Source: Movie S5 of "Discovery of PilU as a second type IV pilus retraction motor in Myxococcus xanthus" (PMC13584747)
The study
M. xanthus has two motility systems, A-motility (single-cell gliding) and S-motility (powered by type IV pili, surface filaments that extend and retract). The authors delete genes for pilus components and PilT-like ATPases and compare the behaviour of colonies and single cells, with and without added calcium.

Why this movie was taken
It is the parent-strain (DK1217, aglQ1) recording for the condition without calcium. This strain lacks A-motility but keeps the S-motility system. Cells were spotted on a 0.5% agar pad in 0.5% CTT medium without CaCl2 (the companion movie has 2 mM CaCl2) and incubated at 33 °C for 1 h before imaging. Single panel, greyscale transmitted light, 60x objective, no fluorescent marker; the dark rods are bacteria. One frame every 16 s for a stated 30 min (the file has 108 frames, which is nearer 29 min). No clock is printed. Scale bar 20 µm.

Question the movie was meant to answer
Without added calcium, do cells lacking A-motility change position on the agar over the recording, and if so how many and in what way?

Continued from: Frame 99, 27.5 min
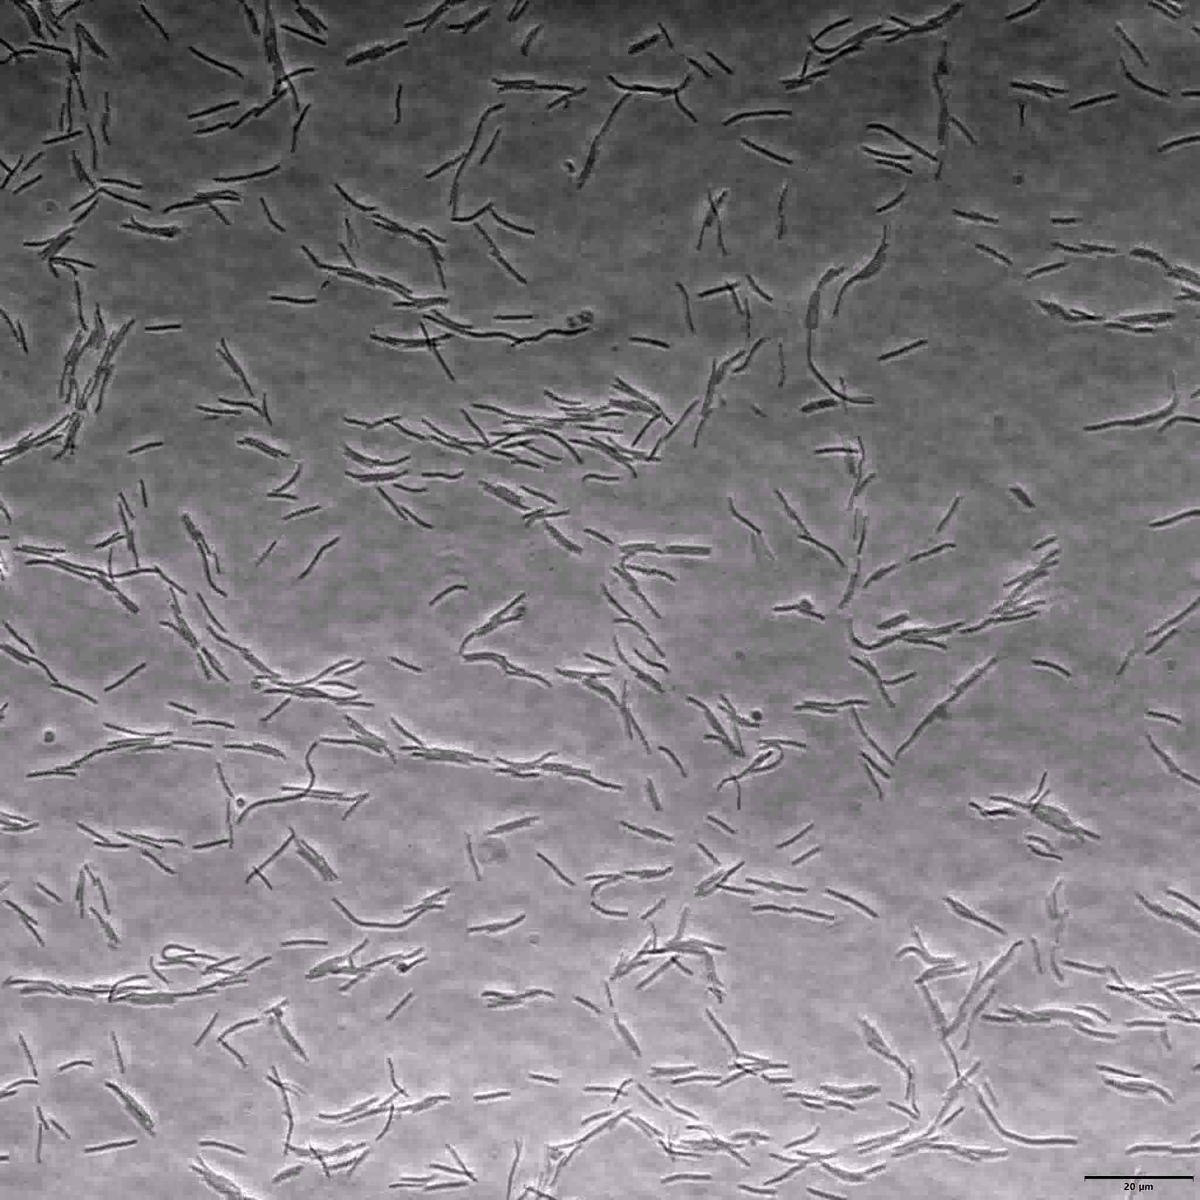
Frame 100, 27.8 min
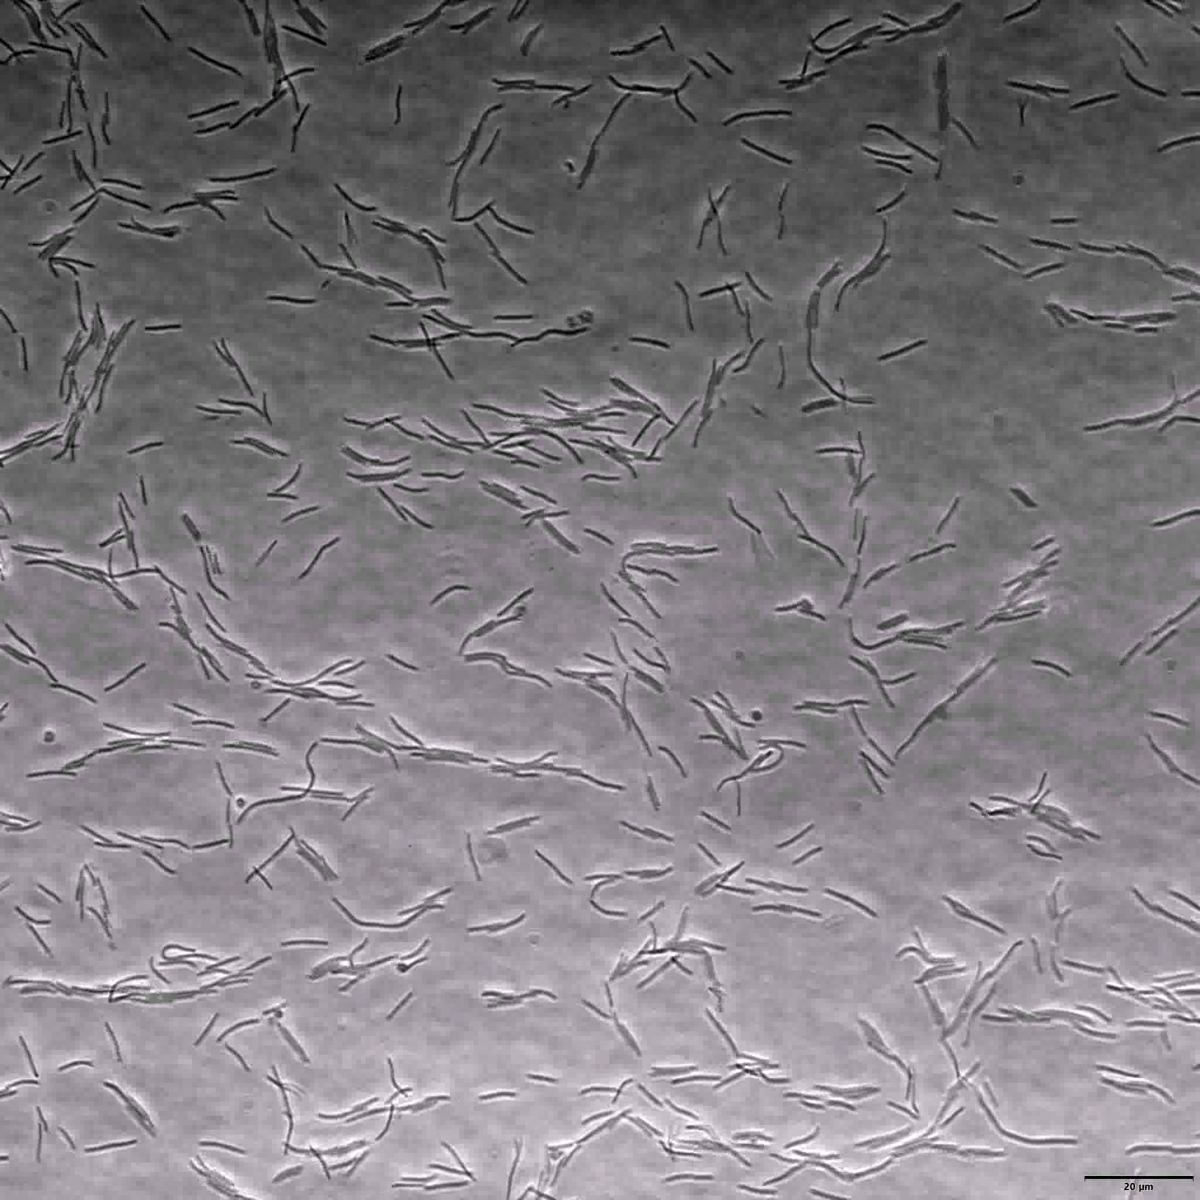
Without added calcium, cells keep exchanging contacts within a single 16-second step, and S-motility is the likely cause, acting in short pulls of about 2 to 3 µm. At the upper left, a lone cell shifts about 2 µm along its axis and touches the end of the string ahead. Near the top edge, a small bundle moves roughly 3 µm to join its neighbour. On the far right, separate cells close up into a nearly continuous file.

Other contacts fail. The long string right of centre parts from its outer bundle, and the left file draws back from the cells beside it, widening their gap. In the centre, two cells that lay side by side with flush ends slide out of register, as cells would if pili pulled one along the other, although passive dragging is possible. The looped cell and crossed pair still hold position, so movement remains local, with no common heading.

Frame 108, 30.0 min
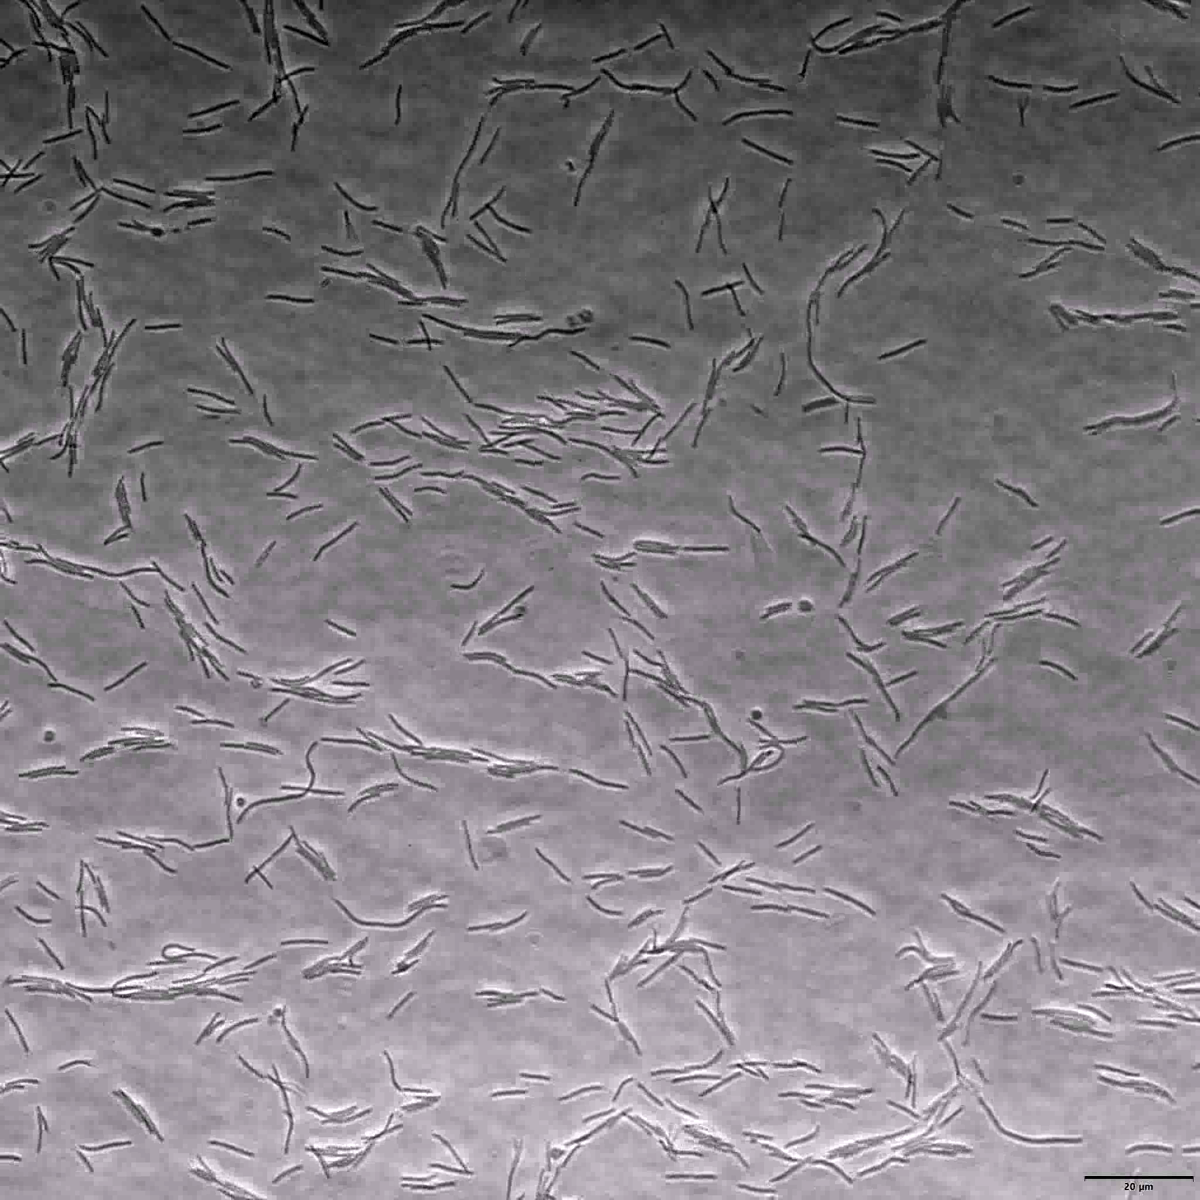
Cells keep remaking their groups without added calcium to the end, and S-motility remains the likely engine. In the centre, members of the raft beside the hooked cluster string out into a file that reaches the looped cell by about 28.6 min and stays linked. Beneath the large central raft, two small groups merge into one file by about 28.9 min, while a sharply bent group nearby straightens and splits. The curved chain joins the string below, and the upright file joins the string above.

On the left, the long file bunches toward its far end and leaves its last cell behind across a gap of about 2 µm, while its near end stays tied to the S-shaped cell. An upright group detaches from the string beneath it. The lone short cell runs back about 13 µm, past its starting point.

Over the half hour, most separate cells that can be followed change position, along their own axes and usually with reversals, so net travel is small and has no common heading. The looped cell keeps its place but changes shape, and the crossed pair hardly moves. In the companion recording made without calcium, cells lacking the pilus subunit PilA stay almost still, which strongly supports pili as the engine here.

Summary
*aglQ1* cells lack the gliding motor, so type IV pili are the likely engine. From other work, pili extend from the leading pole, grip the substrate or exopolysaccharide on neighbours, and retract to pull the cell; switching the active pole reverses it. Pili are not visible here.

At 0 min the cells lie singly, in side-by-side rafts and in end-to-end strings. By 3.9 min many have shifted by micrometres to about a cell length. One lone short cell covers roughly 13 µm by 7.9 min, then shuttles back and forth along the same line to the end. By 11.8 min, rafts have strung out into files and the long string right of centre has gaps. Links on the left then form and break repeatedly. At 21.9–22.1 min, contacts change within one frame step, and by 25.0 min cells have moved between groups. By 30.0 min (labelled time), the left file has swapped the branched cluster for an S-shaped cell and left its last cell behind, and a central file reaches the looped cell. The hooked cell keeps its place but uncurls from about 5 min, and the crossed pair holds from 11.8 min onward. The population stays mixed and spreads little.

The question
Yes: without added calcium, most cells change position. Of 94 separate-cell tracks lasting at least 40 frames, 83% ranged more than 2 µm along their main line of travel and 52% more than 4 µm; some reached about 13–20 µm. (Tracks are stretches, so one cell can give more than one.) Moves are axial and intermittent, and about 90% of the well-followed movers reverse at least once, so net travel is small and there is no common heading. Groups string out, part and exchange cells; a few cells hardly move. Comparing 0.0, 11.8, 21.9 and 30.0 min shows the rearrangement; 21.9–22.1 and 24.7–25.0 min show fast contact changes.

The companion recordings supply the controls. Without calcium, ΔpilA cells (1 of 38 tracks above 2 µm) and ΔpilT cells (0 of 80) stay almost still, so this movement depends on pili and the retraction ATPase. With 2 mM calcium, the parent also moves (87% above 2 µm) and its pattern is remade more fully. No added calcium is not calcium-free: 0.5% agar holds an estimated 0.15 mM, and added calcium changes how cells lacking AglQ spread (PMC8833165). Members of groups remain hard to track, and some may be pushed or dragged. This movie shows no clock; companions with clocks ran 20–25 s per frame, so true speeds may be lower than the labels imply.

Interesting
1. A lone cell works like a shuttle. The short cell above the branched cluster covers about 90 µm in total yet stays on one line about 17 µm long, straying sideways by only about 0.3 µm; it turns about nine times and twice rests at the same point. Isolated cells are often said not to translocate by S-motility (PMC4928896). Deposited exopolysaccharide may act as its rail and anchor. Confidence: high for shuttling, low for cause. Test: label exopolysaccharide and polar pilus proteins, including an exopolysaccharide-deficient strain.

2. Cells differ strongly in activity. A curved lone cell at the far left stays still until 13.2 min, then straightens, reaches a resting neighbour about 5 µm away and slides alongside it. A pilus catching the neighbour could explain this, as could release from a sticking point. Confidence: high for the event, low for cause. Test: track single cells with labelled pili, PilB and PilT on uniform pads.

3. Many separate cells share a rough axis at 0 min and still at 30.0 min, and travel both ways along it. Pad stress or drying flow might have aligned them. Confidence: high for alignment, low for cause. Test: measure orientations on pads rotated or compressed in known directions, including pilus-less cells.

